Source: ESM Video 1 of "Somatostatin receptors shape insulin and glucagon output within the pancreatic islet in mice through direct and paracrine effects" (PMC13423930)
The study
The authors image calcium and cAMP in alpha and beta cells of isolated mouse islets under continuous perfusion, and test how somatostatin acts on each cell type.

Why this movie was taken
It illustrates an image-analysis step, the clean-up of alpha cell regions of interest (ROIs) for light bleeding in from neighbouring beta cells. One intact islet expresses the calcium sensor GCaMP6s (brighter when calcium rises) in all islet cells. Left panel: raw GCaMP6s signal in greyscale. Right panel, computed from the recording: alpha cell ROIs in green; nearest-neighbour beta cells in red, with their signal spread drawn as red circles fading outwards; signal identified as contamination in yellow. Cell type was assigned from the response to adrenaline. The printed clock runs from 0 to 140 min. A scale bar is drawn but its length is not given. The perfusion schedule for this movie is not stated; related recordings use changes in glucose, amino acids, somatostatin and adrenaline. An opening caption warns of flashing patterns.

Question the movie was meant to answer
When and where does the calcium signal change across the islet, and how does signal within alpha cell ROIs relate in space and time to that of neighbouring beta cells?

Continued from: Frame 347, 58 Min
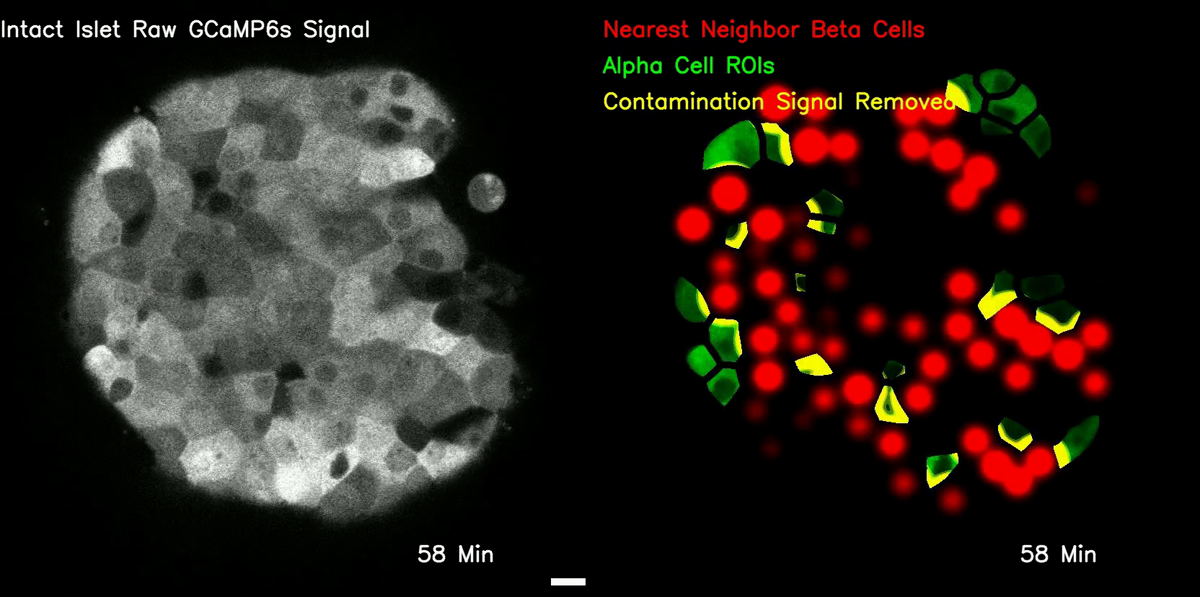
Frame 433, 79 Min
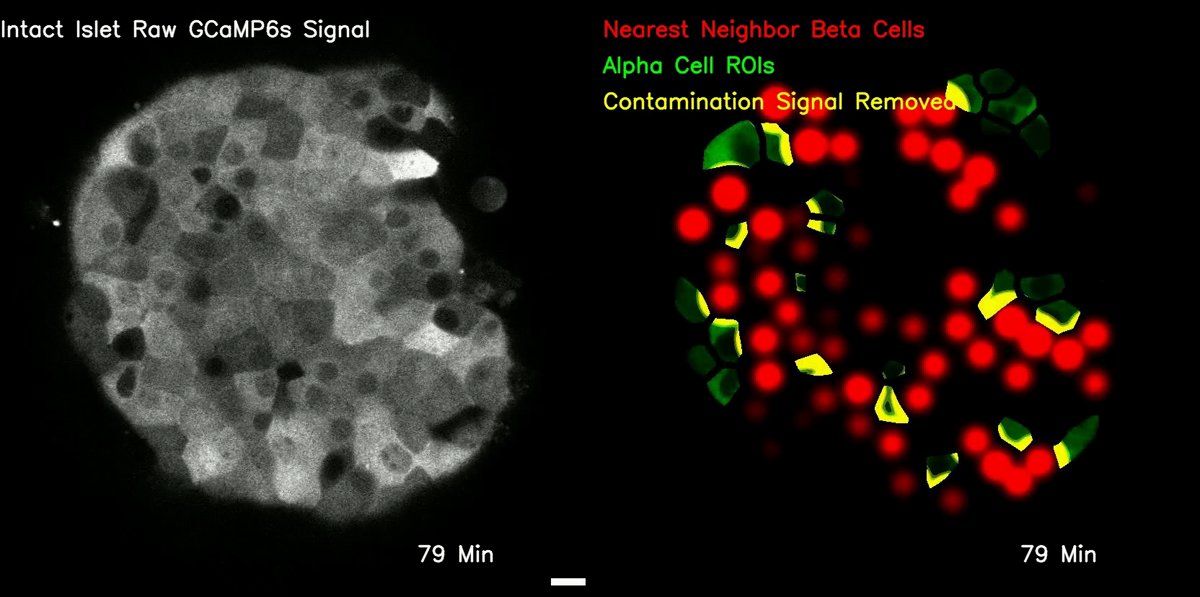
Somatostatin now silences many alpha cells while beta cells keep most of their calcium. The labelled recording of this islet adds 100 nmol/l somatostatin from about 62 to 72 min, over glucose and amino acids. Between 63 and 65 signal drops in most alpha ROIs, and the cluster opposite the notch, one lower rim cell and one far end cell become dark and flat. At 72 to 74 these same cells fire again, some more strongly than before, so the inhibition is reversible. Probably Gi-coupled receptors hyperpolarise the alpha cells and lower cAMP. Escape is uneven: other far end cells still flash at 68, and an inner cell at 64 and 71.

Beta cells decline by only about a sixth and do not recover afterwards, so their change is hard to separate from the sag already under way. Strong glucose plus amino acids may outweigh somatostatin there.

After washout alpha cells flash singly, fitting weak coupling: one opposite the notch rings its nucleus at 76 and is dark by 79. Flagged edges barely change, tracking the beta plateau. One almost wholly flagged inner ROI overlies a cell that rings its nucleus brightly at 61, then darkens amid steady neighbours, strengthening the case that real alpha calcium is removed there. A thin process at the inner alpha pair fires at 61, 72 and 76, but it overlaps an alpha ROI, so alpha is as plausible as delta.

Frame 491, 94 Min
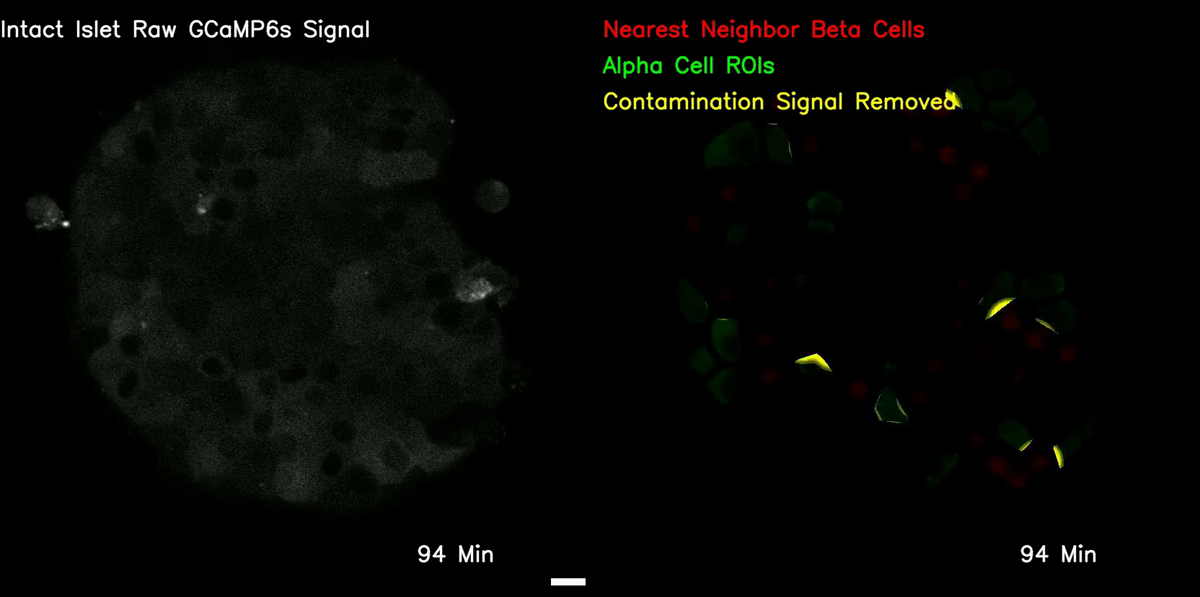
Between 92 and 94 min the whole islet shuts down: beta and alpha calcium fall together after a plateau that had dimmed only slightly by 89 to 91. Granular cells just outside the islet stay bright, so lost illumination is unlikely. The labelled recording of this islet withdraws the amino acids at about 92 min while glucose stays at 16.8 mM. Both cell types had been held active by amino acids, so losing that drive probably lets potassium currents repolarise them; beta cells fall to baseline even though glucose remains high, perhaps because the long activation left them with extra hyperpolarising current.

Until then alpha cells kept their own timing: cells of the cluster opposite the notch light at 82 and 86, one in the far end cluster at 84. The cell under an almost wholly flagged inner ROI rings its nucleus at 82 and 91 but is dark between, amid steady beta cells, so real alpha calcium is very likely removed there. As the mass falls at 93, the angular cell at the inner alpha pair flashes with its processes, again out of step with the beta cells, as a delta cell might.

Within the large rim ROI, a small cell rings its nucleus at 84, then darkens. That ROI may therefore mix alpha and beta signal, rather than being simply misassigned as I suggested. Contamination shrinks to slivers as beta cells dim.

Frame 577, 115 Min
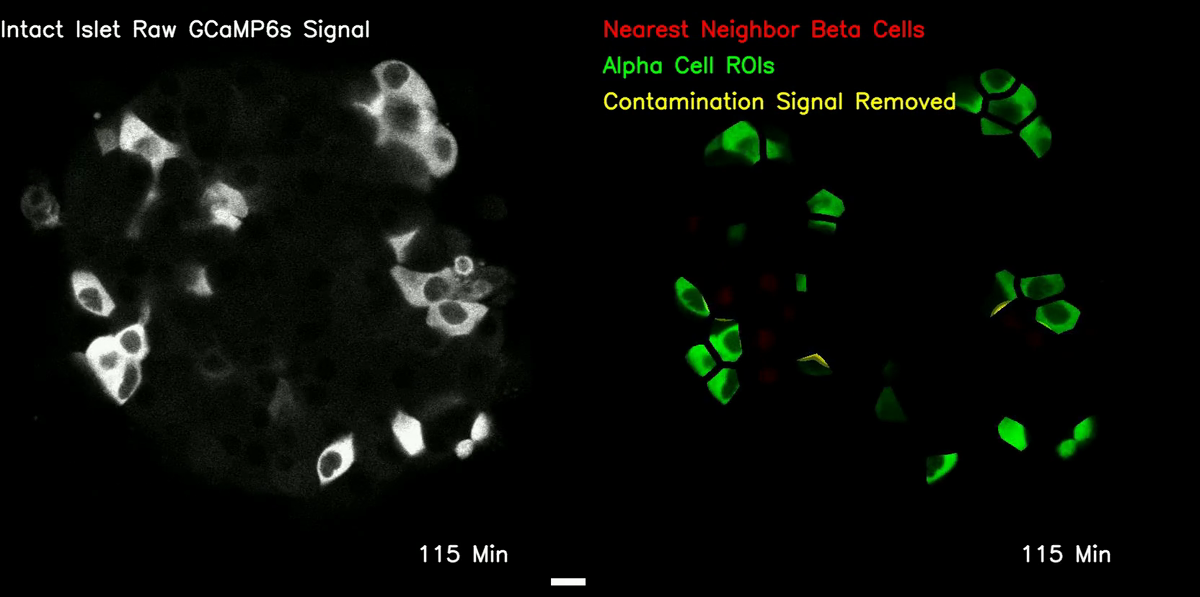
Alpha and beta cells now go in opposite directions: by 115 min most alpha cells are intensely active while beta cells are nearly silent. The labelled recording of this islet adds 100 nmol/l adrenaline to 16.8 mM glucose at about 112 min. Probably beta- and alpha1-adrenergic receptors raise alpha cell cAMP and calcium, while alpha2 receptors hyperpolarise beta cells; in other mouse islets such Gi-coupled inhibition works through the sodium pump (PMC9617941). The cluster opposite the notch fires first, with a small inner alpha cell, at 112, when many beta cells still hold modest calcium; most other alpha cells join within a minute. Uneven drug arrival, differing sensitivity or spontaneous firing could explain the lead.

Before this, with amino acids gone and glucose kept high, beta cells pulse again in three smaller bouts, 96 to 100, 103 to 108 and briefly at 111, with silence between, while nearly all alpha cells stay dark. In the second bout the centre trails the rim by about a minute. Glucose alone thus drives beta but not alpha cells here.

Contamination swells with the beta bouts and nearly vanishes at the alpha peak, so flagging tracks beta light. The large rim ROI follows those bouts only partly, then lights at 112, supporting a genuine alpha cell within it. That cell sends out a long process, so processes are weak evidence for delta identity.

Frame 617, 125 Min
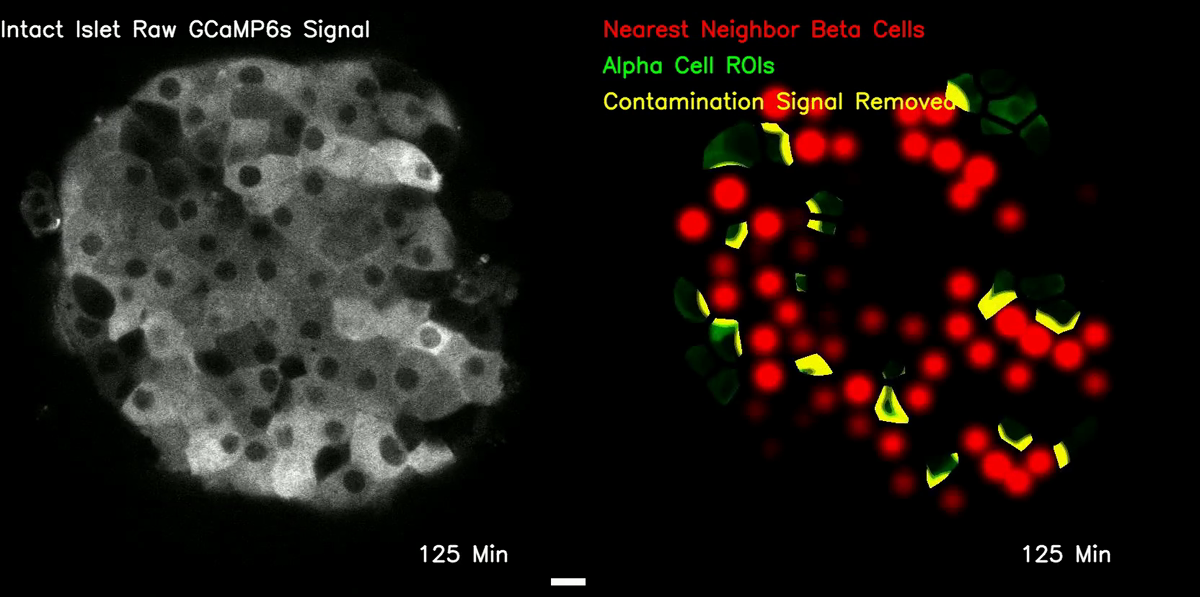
Alpha and beta cells swap states again as adrenaline washes out; the labelled recording of this islet ends adrenaline at about 122 min and, with it, lowers glucose to 5.5 mM. Until about 122 min beta cells stay nearly silent, with faint recovery at one flank, while most alpha cells hold high calcium. They do not act as one: a lone flank cell is dark by 117, and a lower rim cell drops out, returns at 118 to 120, then stops. By 123 most alpha cells have dimmed and scattered beta cells light individually; by 125 nearly the whole beta mass is active and alpha cells, including the late-firing triplet, are dark. Loss of alpha2 inhibition probably lets beta cells depolarise before the high glucose and its metabolic drive have fully gone, and somatostatin or beta cell signals may help quiet alpha cells.

The large rim ROI darkens as beta cells brighten, so misassignment now looks unlikely there. An inner ROI stays flagged beside nearly dark beta cells while its cell faintly rings its nucleus, suggesting weak alpha calcium is removed. At 125 flags again line beta-facing edges, as spill predicts.

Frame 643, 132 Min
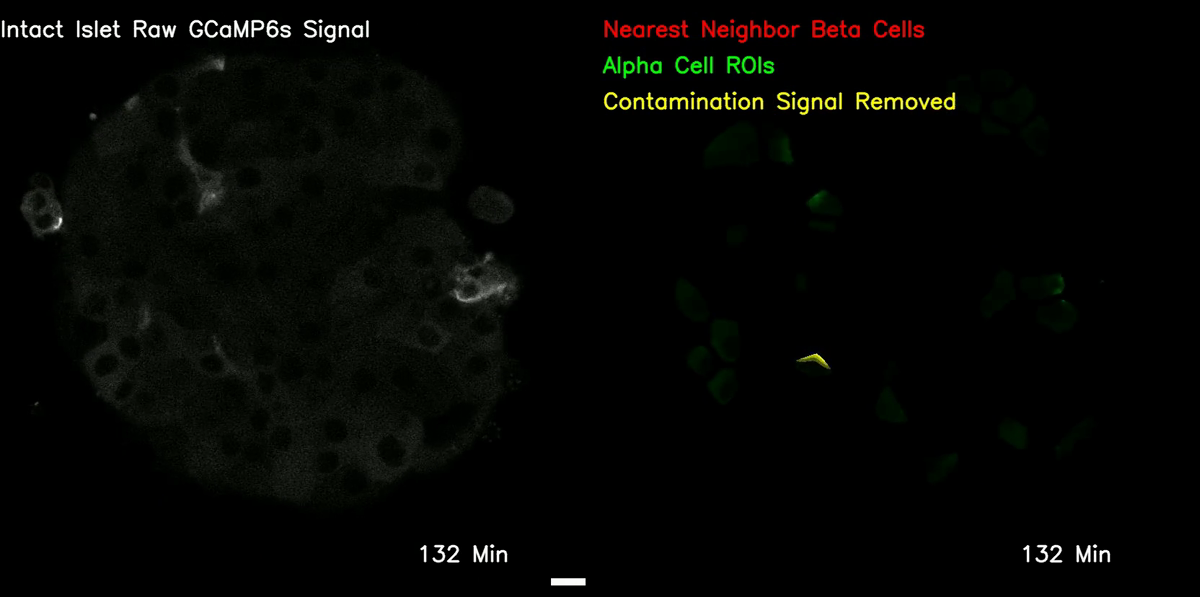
The beta cell mass finishes one large pulse after the adrenaline washout and falls silent again. GCaMP6s peaks at about 126 min, drops within two minutes, and is near baseline by 129. The outer cells on the side away from the notch dim first, the centre follows slightly later, and notch-flank and a few lower-rim cells linger. The labelled recording of this islet has glucose at 5.5 mM from about 123, so fading metabolic drive probably lets KATP channels reopen, starting where the new perfusate arrives first, while pumps clear calcium. Silence to 132 is what low glucose predicts.

Most alpha cells stay dim, so neither beta silence nor 5.5 mM glucose switches them on. As the beta glow fades, a cell at the inner alpha pair shows up from 127 to 128, and by 132 its long process lights toward the rim. The process seems to cross a neighbouring alpha ROI, whose edge brightens unflagged: probably spill from a cell the beta-based correction ignores.

Conversely, one inner ROI stays partly flagged with no visible beta spread and brightens at 132 along a thin process, strengthening the case for over-correction.

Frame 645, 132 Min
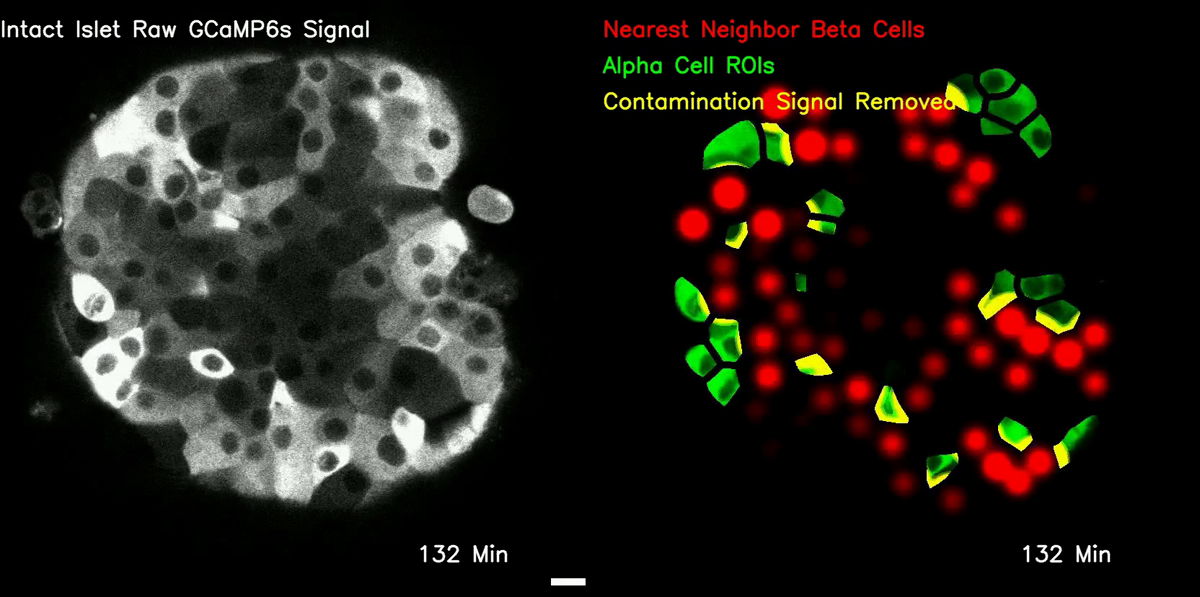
Alpha and beta cells depolarise together, turning a silent islet into a strongly active one within the same clock minute. The labelled recording of this islet adds 30 mmol/l potassium chloride in 5.5 mM glucose at about 132 min. High potassium shifts the potassium equilibrium potential and opens calcium channels directly, bypassing KATP channels, so it recruits both cell types and also the round cell detached from the islet without needing gap junctions.

Alpha cells of the cluster opposite the notch and several along the lower islet now outshine neighbouring beta cells, while many central cells stay dimmer, perhaps from less sensor, later drug arrival or poorer light collection.

One mostly flagged inner ROI overlies a cell about five times brighter than its surroundings, the clearest sign yet of over-correction. Granular cells outside the islet brighten only slightly, so the jump is not a general change of display brightness.

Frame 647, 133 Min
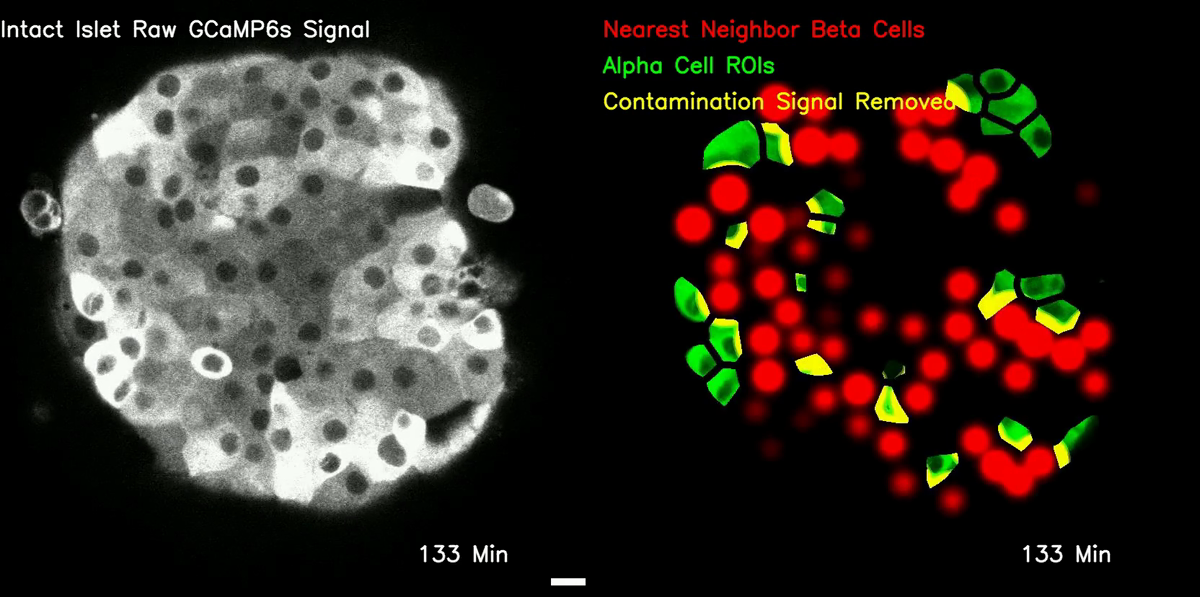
The depolarisation now reaches most of the beta cell mass: within about a minute the dim centre lights with GCaMP6s around its nuclei, while the outer cells stay high. The dimness I noted at 132 min was therefore largely later recruitment, although the centre remains weaker. Slow diffusion of the potassium-rich perfusate inward could cause the lag, but a large cell near the lower rim also fills late, so differences in excitability probably contribute. Sustained activation of both cell types fits the potassium chloride still in the bath.

The alpha cells opposite the notch and the inner alpha cell stay brightest. The inner cell changes from a spindle to a smooth oval, and many nuclei look rounder and clearer; swelling, as high potassium can cause, is possible, but a small focal shift would look the same.

Beta spread grows inward while most flagged areas barely change, because their nearest beta cells were already active. Granular cells outside the islet brighten too, perhaps because some hold sensor and depolarise, or because they catch light from the islet.

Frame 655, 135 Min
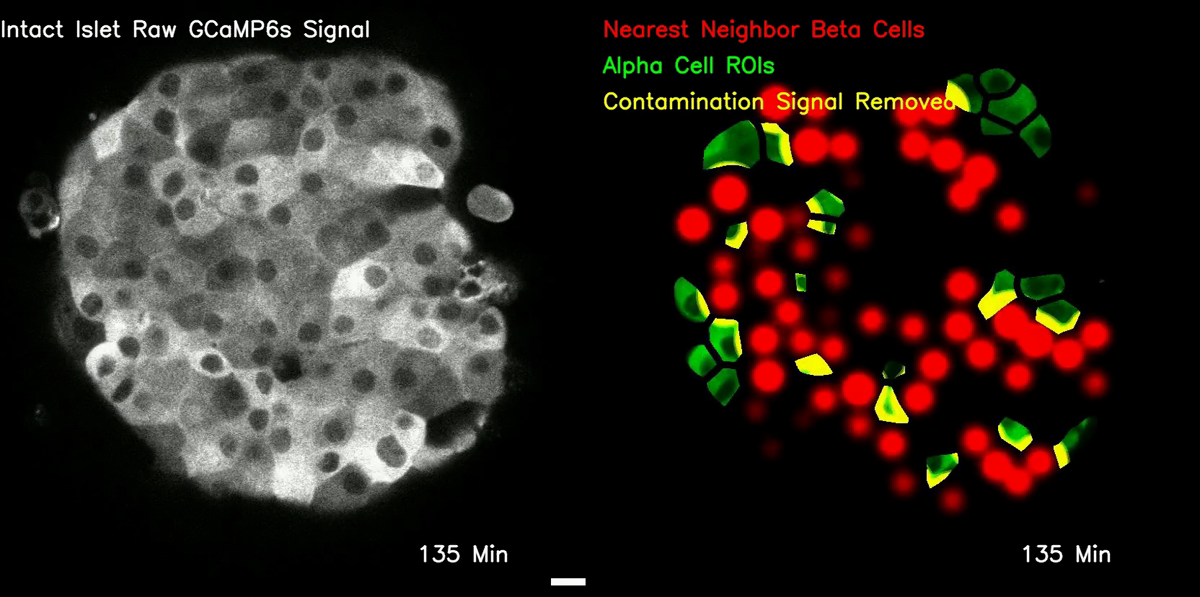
Alpha and beta calcium hold their shared peak until 134 min and then decline together; by 135 most cells remain above their silent baseline. The late-recruited centre is still climbing until 134, so the beta mass as a whole peaks then, and the fall is steepest in the outer cells, which makes the islet more even. The labelled recording of this islet ends potassium chloride at about 134, so washout entering from the rim probably starts the fall; calcium channel inactivation and pumping may add to it.

Cells leave the peak individually. A beta-region cell beside the notch and one lining it stay bright, and several central cells darken singly, which argues against one coupled repolarisation.

Alpha cells opposite the notch dim unevenly. The inner oval alpha cell loses its saturated glare and now stands out less from its neighbours, yet its ROI stays almost wholly flagged, so over-correction again probably hides real alpha calcium. Flags and beta spread barely shrink, so the display seems saturated and follows beta calcium only coarsely here.

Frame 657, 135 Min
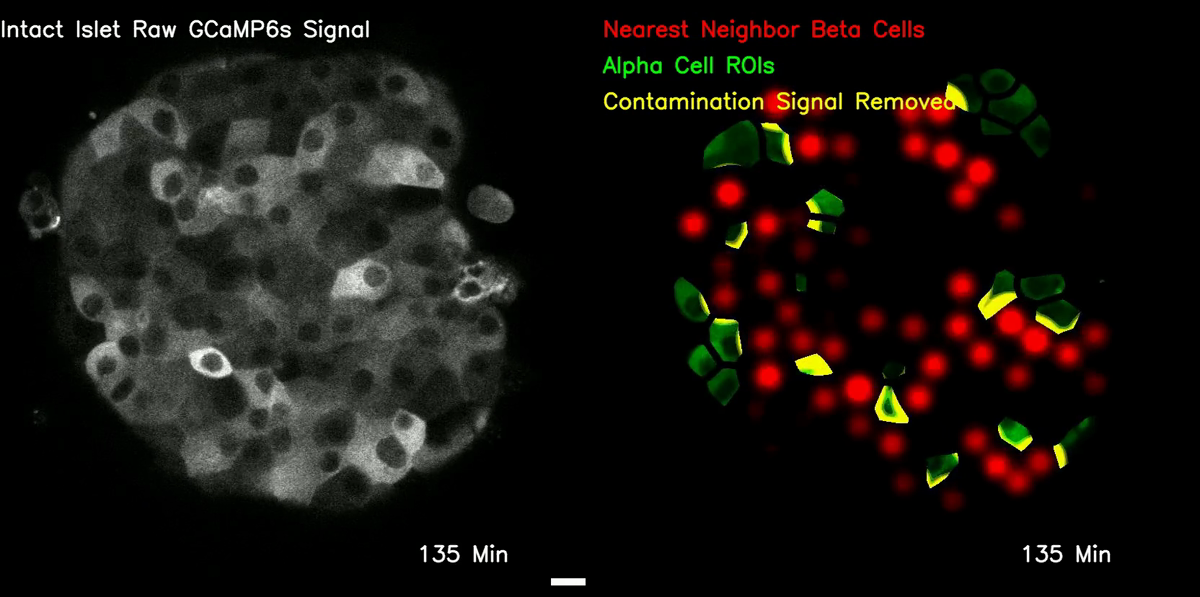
The shared depolarisation now ends across the whole islet: within the same clock minute, GCaMP6s falls by about half in most beta cells, including the centre that held on before. The detached round cell dims too, and the granular cells outside lose some signal. With potassium chloride gone from the perfusate, repolarisation closes calcium channels and pumps clear the residue.

The slight outer-to-inner order supports washout over channel inactivation alone. Scattered stragglers, including the beta cell near the notch, still outshine their neighbours, through slower clearance or continued firing.

The inner alpha cell holds its ring at about the same level, or marginally higher, while everything around it halves, so it stands out again. Slower clearance or a little continued calcium entry could keep it high; a small focal change could mimic the slight rise. Its ROI nevertheless stays almost wholly flagged as beta spread shrinks, strong evidence of over-correction. That spread now visibly follows falling beta calcium, while most flags do not, so the saturation I suggested applies mainly to the flags.

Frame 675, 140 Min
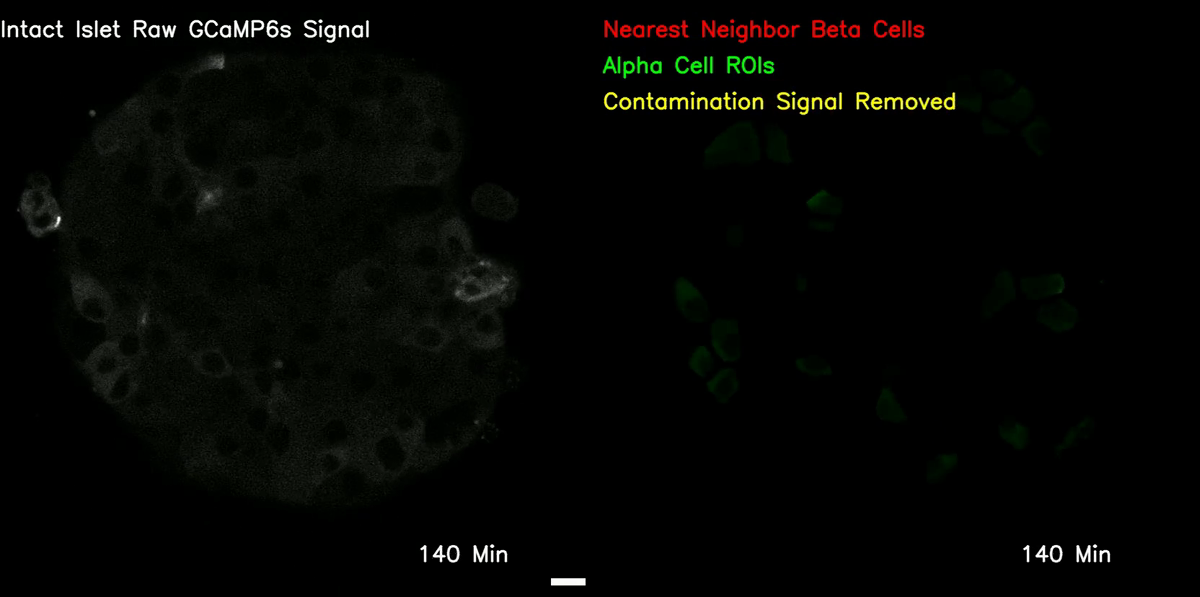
Alpha and beta cells return to low calcium together, completing the shutdown: GCaMP6s collapses across most of the islet within about a minute, then fades slowly to near baseline by 138 min. The detached round cell dims too, as expected of potassium chloride washout into 5.5 mM glucose. Repolarised membranes would close calcium channels while working pumps clear the residue.

The tail is cell-specific. In the alpha cluster opposite the notch, one cell keeps a bright ring until about 137, and a small cell at the notch flashes at 136 to 137. The inner oval cell, which had outshone its neighbours at 135, is dark by 136.

The cell at the inner alpha pair then lights its long process at 138 to 139 before it fades. Again it crosses a neighbouring alpha ROI, whose edge brightens unflagged, strengthening the case for non-beta spill; the cell could be alpha or delta.

The oval cell's ROI loses its flag last, after its calcium and visible beta spread have faded, so the correction probably overestimates contamination there.

